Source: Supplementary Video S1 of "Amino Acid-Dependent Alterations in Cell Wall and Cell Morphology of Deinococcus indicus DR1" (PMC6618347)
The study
The authors isolated this red-pigmented, aerobic, Gram-negative bacterium from a wetland in Dadri, India. They grow it in several media, both minimal and nutrient-rich, and examine its cell shape, growth, division and cell wall composition.

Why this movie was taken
It follows live cells after a change of medium. Cells grown overnight in PYE medium (low in peptone and yeast extract) were washed, put into fresh nutrient broth (NB, a richer medium), grown briefly, then placed on 1% agarose made in NB and filmed at 30°C. Single panel, DIC (transmitted light), 100× oil objective; no fluorescent marker, so grey levels and shading show optical relief, not a label. Strain DR1, with no mutation or drug described. 20 frames; no clock is printed. The video caption says 7 h of filming, the methods say 8 h; the frame interval is not given. Scale bar 2 µm.

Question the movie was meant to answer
How do the cells grow and divide after the move to nutrient broth, and does their shape or arrangement change over time?

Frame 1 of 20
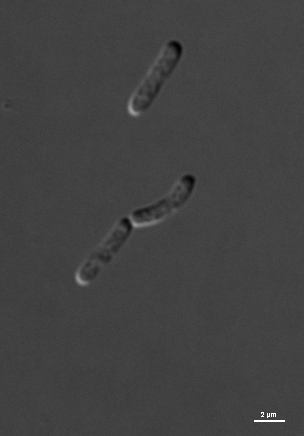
Deinococcus indicus DR1 starts this movie as separate or paired rods that have just moved from the leaner PYE medium into nutrient broth. Three cells are visible, each about 5–6 µm long and 1 µm wide: one lies alone, and two meet end to end, probably sisters from a recent division whose poles have not parted. The sharp cleft and the angle between them suggest that the septum is complete and the junction flexible, though DIC cannot show whether wall or outer membrane still links them.

In rod-shaped bacteria generally, new peptidoglycan lengthens the side wall, then the FtsZ-based division machinery builds a septum and hydrolases split the daughters apart. Gram-negative cells must also draw in their outer membrane. Richer food usually speeds growth, so shape and arrangement depend on whether division and separation keep pace with it. The movie tests that balance.

One paired cell is bent and slightly narrowed partway along, and its partner has a faint, off-centre unevenness; either could be an early division site, but neither is a clear constriction. The mottled cytoplasm may reflect nucleoids or storage granules, which DIC cannot identify. All three cells look intact, but a single frame cannot show whether they are growing yet.

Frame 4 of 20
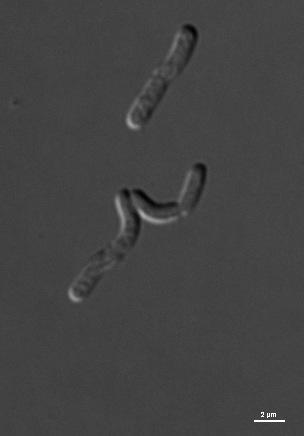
The cells are now growing after the shift, and the bent cell is completing a division. The lone rod has lengthened from about 5.5 to nearly 8 µm with little change in width, so growth is mainly elongation, probably by side-wall peptidoglycan insertion. Its first step was smaller than the next two, perhaps a short adjustment to nutrient broth. It and the lower paired cell now show shallow mid-cell waists, probably early division sites.

The bent cell's narrowing, uncertain earlier, has deepened into a sharp cleft between two segments of about 3.5 µm, supporting it as a division site. DIC cannot show whether the cytoplasm is sealed or what the tiny bead at the cleft is.

The older junction has folded into a tight V, its poles still together and the cells curving. Elongating cells probably push against each other while agarose friction restrains their far ends, so the chain buckles; a persisting wall or envelope link, or simple adhesion, could hold the poles.

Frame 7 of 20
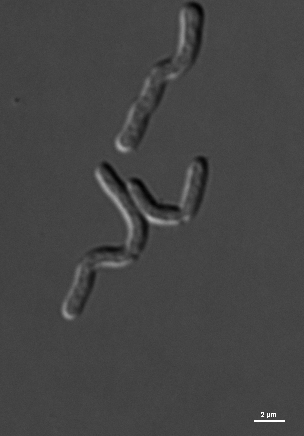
The cells have entered rapid growth, and the two shallow waists seen earlier have become flexible joints, supporting them as division sites. The lone rod lengthened from about 7.6 to 11 µm and the lower cell from about 8.5 to 13 µm with little change in width, so elongation still outpaces separation. Both now kink at the mid-cell joint. Septum building probably makes this a weak point that folds as the halves push against agarose friction, though DIC cannot show whether either septum is closed.

The lower cell's outer half has a second, softer bend, which could be buckling or a next division site. The pair that cleaved earlier grew more slowly, by roughly a fifth, and stays joined at its cleft.

The old V junction has opened: the lower cell's pole slid gradually past its neighbour's, leaving the two flank to flank. That argues against a lasting wall or envelope link at those poles; adhesion or simple crowding may keep them in contact.

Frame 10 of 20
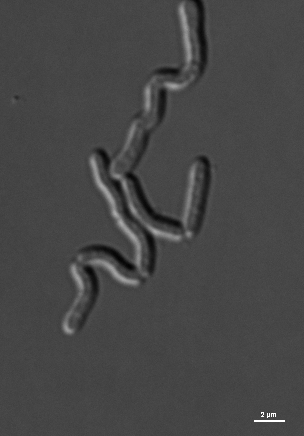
The cells are starting new divisions before the earlier sisters have separated, so they are turning into chains. The lower cell's outer half has become a sharp joint where it had a soft bend, making a division site more likely than simple buckling. Its inner half, about 9 µm long, now has a shallow notch near the middle, and the upper rod's lower half has gained an offset constriction. Division is therefore probably moving toward the quarter positions while the mid-cell joints still hold, perhaps because septation begins faster than hydrolases and outer-membrane invagination can part the daughters.

Growth remains fast: the lower cell lengthened from about 13–14 to 18 µm, and the upper rod from 11 to at least 14 µm, its far end now leaving the field. The cleaved pair's straight segment grew by about 25%, a little faster than before but still behind the lower cell's roughly one third, and it remains joined at its bead-marked cleft.

The upper rod's advancing pole has wedged between its two neighbours. Rising curvature in the chains fits growth against friction and contact.

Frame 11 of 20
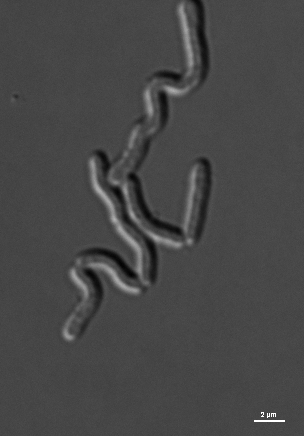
The chains keep elongating, and because no joint parts, the new length goes into bending and wedging. The straight segment of the cleaved pair lengthened by about 6%, close to its recent pace, and the lower chain's inner half gained about 5% end to end. Width stays nearly constant, consistent with side-wall growth.

The upper rod's free pole has pushed about 0.4 µm farther between its neighbours, and the gap between their flanks just ahead of it has widened. Growth is probably driving the pole in like a wedge, while agarose friction resists. Its end segment shows weak, uneven relief, most likely because it lies along the DIC shear direction, so its inner texture should not be read as a new septum.

In the lower chain, the middle segment arches more and the outer segment has a firmer elbow, with no cleft there, which favours buckling for now. The inner half's quarter-position notch persists but has not clearly deepened, so active constriction there remains unproven.

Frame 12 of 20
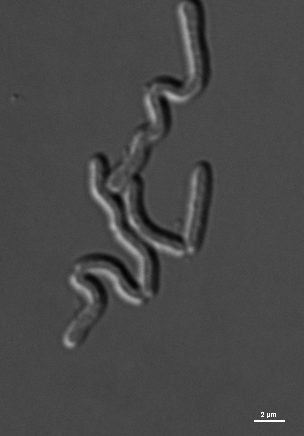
The chains keep elongating, with no joint parting. The cleaved pair's straight segment lengthened from about 5.4 to 5.8 µm, again about 6%, and the lower chain's inner half by roughly 5% end to end, at near-constant width, so growth is steady over these two steps.

The upper chain's pole has advanced nearly another half micrometre. The bent segment's pole beside it has been pushed aside by about 0.25 µm, while the other neighbour's pole moved about 0.2 µm back along the wedge's direction. Growth behind the advancing pole probably drives this wedging; the bent segment's flexible junction with its sister may make it easier to swing outward.

The upper chain's tight bend has sharpened into a corner with a slight outer notch, suggesting a septal joint rather than buckling alone. The lower chain's quarter-position notch persists without clear deepening, and its outer elbow still lacks a cleft.

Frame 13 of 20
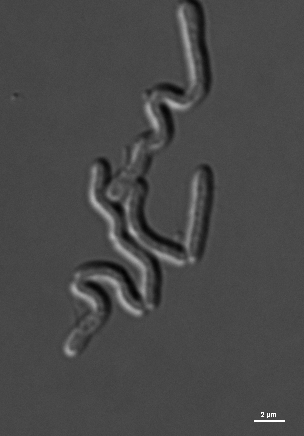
The chains keep elongating without separating, and the whole cluster is now moving. The cleaved pair's straight segment lengthened from about 5.8 to 6.2 µm and the lower chain's inner half by roughly 4% end to end, with width nearly constant.

The upper chain's pole advanced about 0.6 µm, but its neighbours' nearest poles moved some 0.25–0.3 µm the same way, so only part of that is wedging. Joints farther along moved more, about 0.65 µm at the pair's cleft and 0.8 µm at the lower chain's mid-cell joint. That gradient fits elongation pushing segments outward against agarose friction, perhaps on top of a slower slide of the cluster. The bent segment's pole has been nudged aside again and now flares slightly.

The inner half's quarter-position notch now kinks more sharply, which makes a weak septal joint there more likely, though no opposing cleft shows.

The wedged segment shows a new transverse break behind its tip, and the lower chain's end segment has uneven, compartment-like texture. Either could be a new septum. Overlap or buckling could explain the first, and both lie at the angle where DIC relief is weak, so neither is a confirmed division.

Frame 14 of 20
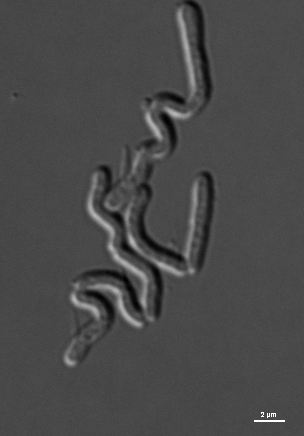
The chains keep elongating without parting, and their joints keep folding. The cleaved pair's straight segment lengthened by about 5%, to roughly 6.7 µm. The inner half gained only about 3% end to end, but its quarter-position kink is sharper, so some new length has probably gone into bending. That strengthens the case for a flexible septal joint there, though it still lacks an opposing cleft.

The transverse break behind the wedged tip now marks a clear change of angle, favouring a joint or fold over simple overlap. At the upper chain's corner, a small knob stands out where walls meet; it may be a swollen septal junction.

The wedge still gains ground: its pole moved about 0.7 µm while the two neighbours' poles moved 0.4–0.5 µm the same way, a relative advance of about 0.2–0.3 µm. The shared part looks like the cluster sliding over the agarose, since a background speck stayed in place while the upper chain's far pole came slightly farther inside the field. Growth need not therefore have driven all of it.

Thin strands beside two folds are clearer; they could be envelope material or fluid edges.

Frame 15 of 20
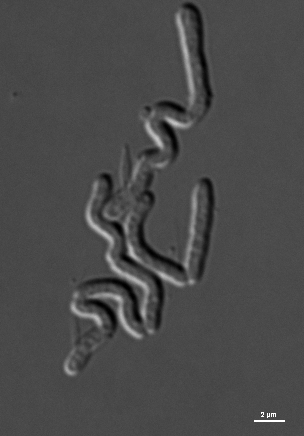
The chains are still elongating without parting, and the cluster is both stretching and sliding. The upper chain's far pole shifted about 0.25 µm, its corner about 0.6 µm, and the lower chain's mid-cell joint about 0.8 µm, all toward the lower chain. The gradient fits added length pushing segments outward, but even the far pole moved the same way, so a slide of the whole cluster probably accounts for about a third of the largest shifts.

The cleaved pair's straight segment gained another 4–5%, while the lower chain's inner half gained only about 2% end to end as its quarter-position kink deepened, so growth there still partly becomes folding.

The bent segment's pole is now a hooked, rounded end with a concave flank below it. Pressure from the wedged pole could bend it; a small polar division is possible but unproven. The upper corner's knob is rounder and more distinct, perhaps a swollen septal junction or envelope bleb.

The thin strand beside the wedge lengthened as the cells moved past its nearly stationary tip, suggesting stretched material or a fluid edge, and showing that the cells moved rather than the field.

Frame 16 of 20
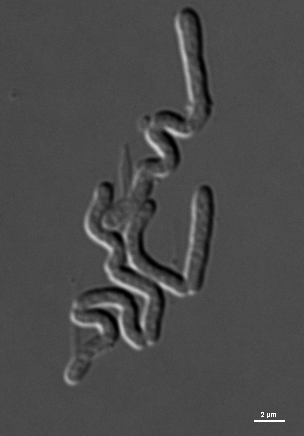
The chains keep elongating without parting, and the cluster goes on sliding along the surface as it grows. The upper chain's far pole moved about 0.35 µm, its elbow about 0.5 µm, its knobbed corner about 0.65 µm and most segments beyond it 0.5–0.8 µm, all toward the lower chain. The straight outer arm of the upper chain therefore gained only about 0.2 µm, pushing the rest a little ahead of it. Because the far pole also moved this way, elongation alone is not enough; the cluster may be sliding in a fluid film. The strand's fixed tip argues against stage drift.

The wedged pole travelled with its neighbours, so it gained little ground between them.

The cleaved pair's straight segment gained about 3%, a smaller step than before. A faint transverse band about two-thirds of the way toward its cleft could be an early septum, but its outline shows no constriction. The cells look slightly wider, but a background speck has softened at the same time, so a small focus change is likelier than real widening. The lower chain's end lobe stands out from the stretch behind it, but weak relief at this angle could produce that look, so it is no evidence of division.

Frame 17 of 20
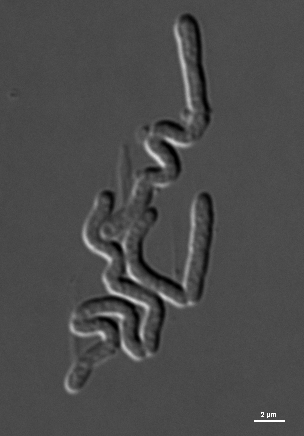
The chains keep elongating without parting, and the fold pattern increasingly looks like a string of septal joints. The middle segment of the lower chain, until now mostly an arch, has squared into a corner with a slight break in its outer flank, which makes a new joint there plausible, though buckling can also square a fold. The cleaved pair's straight segment gained about 3–4%; last interval's faint band shows no constriction, so it remains unproven.

A second knob has become distinct beside the upper arm's elbow. A small envelope bleb or a minicell-like off-centre division could explain it, but DIC cannot show whether it contains DNA. The bent segment's pole keeps its rounded, hooked shape, with no new cleft behind it.

The upper chain's far pole slid about 0.45 µm and the lower chain's mid-cell joint about 0.75 µm, but the lower chain's end only about 0.55 µm. The segments in between are therefore being squeezed and folded. A background speck and the strand's tip stayed still, so the cells themselves are sliding.

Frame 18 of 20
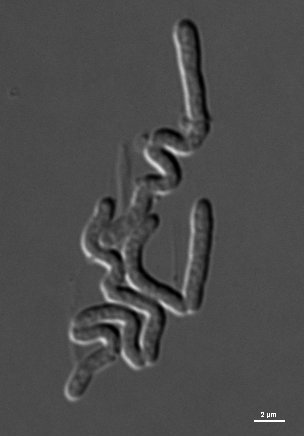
The chains keep elongating without parting, while most of this interval's movement is shared sliding. The cleaved pair's straight segment gained only about 2%, within measuring error, continuing a run of smaller steps. Growth may be easing, though the poles are hard to place that finely.

The upper chain's far pole moved about 0.35 µm and its corner about 0.55 µm, so elongation of the outer arm and some opening of its elbow probably add to the slide. The lower chain's mid-cell joint moved about 0.6 µm and its far end about 0.5 µm, so the segments between them were squeezed less than before.

In the inner half, the outer flank now breaks between its free pole and the quarter-position kink. That could be a new division site, but one side alone could equally be buckling.

The lower chain's end segment looks like one continuous, full rod, and the bent segment's hooked pole has not pinched off, so neither shows a completed new division.

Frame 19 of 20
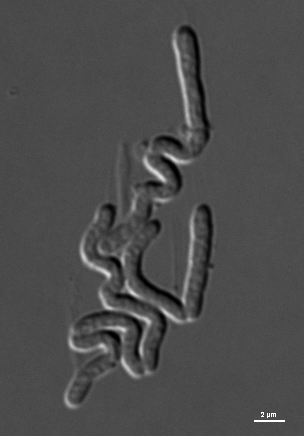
The chains keep elongating slowly without parting, and most movement is still shared sliding. The cleaved pair's straight segment gained only about 2%, to roughly 7.5 µm, and the lower chain's inner half about 1% end to end. Each step is within measuring error, but the run of small gains since the 5% steps strengthens the case that growth is easing, if frames are evenly spaced. Crowding, local nutrient or oxygen shortage, or the illumination could be responsible; the movie cannot separate them.

The upper chain's far pole slid about 0.4 µm and its elbow about 0.5 µm. The lower chain's mid-cell joint and far end each moved 0.5–0.55 µm, so the intervening folds mostly kept their shape.

A tiny bead has appeared on the straight segment's flank, close to mid-length. It could be an envelope bleb at a future division site or adhering debris; no cleft accompanies it. The cleaved pair and the mid-cell joint still hold together, so separation continues to lag behind division.

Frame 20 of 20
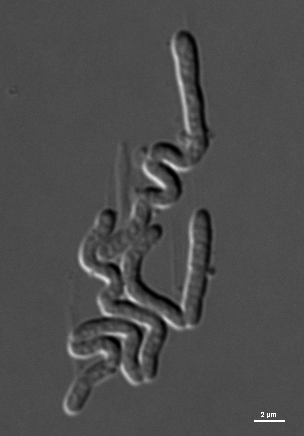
The chains end the movie still elongating slowly and still joined. The cleaved pair's straight segment gained about 2%, again within measuring error, extending the run of small gains. Its flank bead has enlarged and moved with the segment, holding a place close to mid-length, so it is attached to the cell. Similar beads or knobs sit at the pair's cleft and the upper chain's elbow, so an envelope bleb at a future division site is possible, but small debris also lies near these cells and could stick; no clear opposing cleft confirms a septum. The bent sister keeps its curve.

The upper far pole slid about 0.35 µm and the lower chain's end about 0.5 µm, mostly shared sliding with a little outward growth.

Overall, after the move to nutrient broth, short rods became long, folded, multi-jointed chains of nearly constant width. Elongation and probable septation outpaced separation; DIC cannot show how many compartments are sealed, or whether the remaining links are wall, outer membrane or both.

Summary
After the shift to nutrient broth, *D. indicus* DR1 elongates and probably septates faster than its daughters separate. If the frames are even and span 7–8 h, each step is about 22–25 min.

The three rods, each about 5–6 µm long, lengthened from the first frames. By frame 4 (about 1.1–1.3 h) one cell had cleaved into joined sisters. By frame 7 (2.2–2.5 h) the lone rod had doubled, the mid-cell waists had become flexible joints, and the oldest junction had parted. By frame 10 (3.3–3.8 h) notches and bends near quarter positions suggested new divisions before the older joints released.

Later growth went largely into folding: joints buckled as segments pushed against neighbours and agarose friction, and from about frame 13 the cluster also slid, the upper far pole by 0.25–0.45 µm per frame from frame 14. Width changed by no more than about a tenth, suggesting mainly side-wall growth. The straight sister grew from about 3.5 µm in frame 4 to 7.5 µm, its gains falling from 7–8% per frame (frames 4–10) to about 6% (frames 10–13) and below 2% at the end.

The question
The movie answers the question partly. It clearly shows that cells grow after the shift (frames 1–10) and that arrangement changes from single or paired rods to long, folded chains (frames 10, 14, 17 and 20). The cleft in frame 4 supports binary division near mid-cell, and the joints in frames 7–10 suggest repeated division with delayed separation.

Individual cells remain rod-like, but their chains bend strongly. DIC does not show which joints are closed septa, so multicellular chains cannot be fully separated from partly septated filaments.

The paper's companion movie follows the reverse move, from nutrient broth to PYE. Its chains begin with clear clefts every 3 µm or so, and then yield many short rods with regular clefts, without long folded filaments. This supports a medium-dependent, reversible change, but it is not a side-by-side control, and this movie has only three starting cells.

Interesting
Chaining need not mean faster growth. Cell-covered area rose about threefold in nine frames here (doubling in about 2–2.3 h), but about fivefold in ten frames of the PYE movie (doubling in a little over 1 h if its 23 frames span 6 h). Slow daughter separation in nutrient broth may therefore matter more than fast elongation. Confidence is moderate, since intervals are inferred and only one group of cells was filmed per medium. In *D. radiodurans*, too, full-strength medium gave multicell forms and diluted medium single cells (PMC2714317). The two DR1 amidases studied in other work can partly relieve the chaining of amidase-deficient *E. coli* (PMC10964502), so comparing amidase activity in both media would test this idea.

Parallel faint strands lie behind several cells by frame 20, opposite to the slide, and the wedge strand's tip stayed fixed from frame 14 while the cells moved on. I am fairly confident they are trails, but they could be shed envelope or slime, fluid wakes or grooves in the agarose. Membrane and polysaccharide dyes, or firmer, drier agarose, would test this.

Beads appear at the cleft, at elbows and on the straight sister's flank (frames 17–20). They might be outer-membrane blebs where envelope constriction lags behind septation. Confidence is low, because debris or small off-centre divisions remain possible. Membrane and DNA dyes, a fluorescent D-amino acid and cryo-electron tomography could distinguish these.

Growth slows while the joints persist: the same straight sister fell from 7–8% per frame to under 2%. Nutrient or oxygen limitation, illumination or entry into stationary phase could explain this. The trend is likely; its cause is unknown. Perfused medium, controlled oxygen and reduced light exposure would test it.

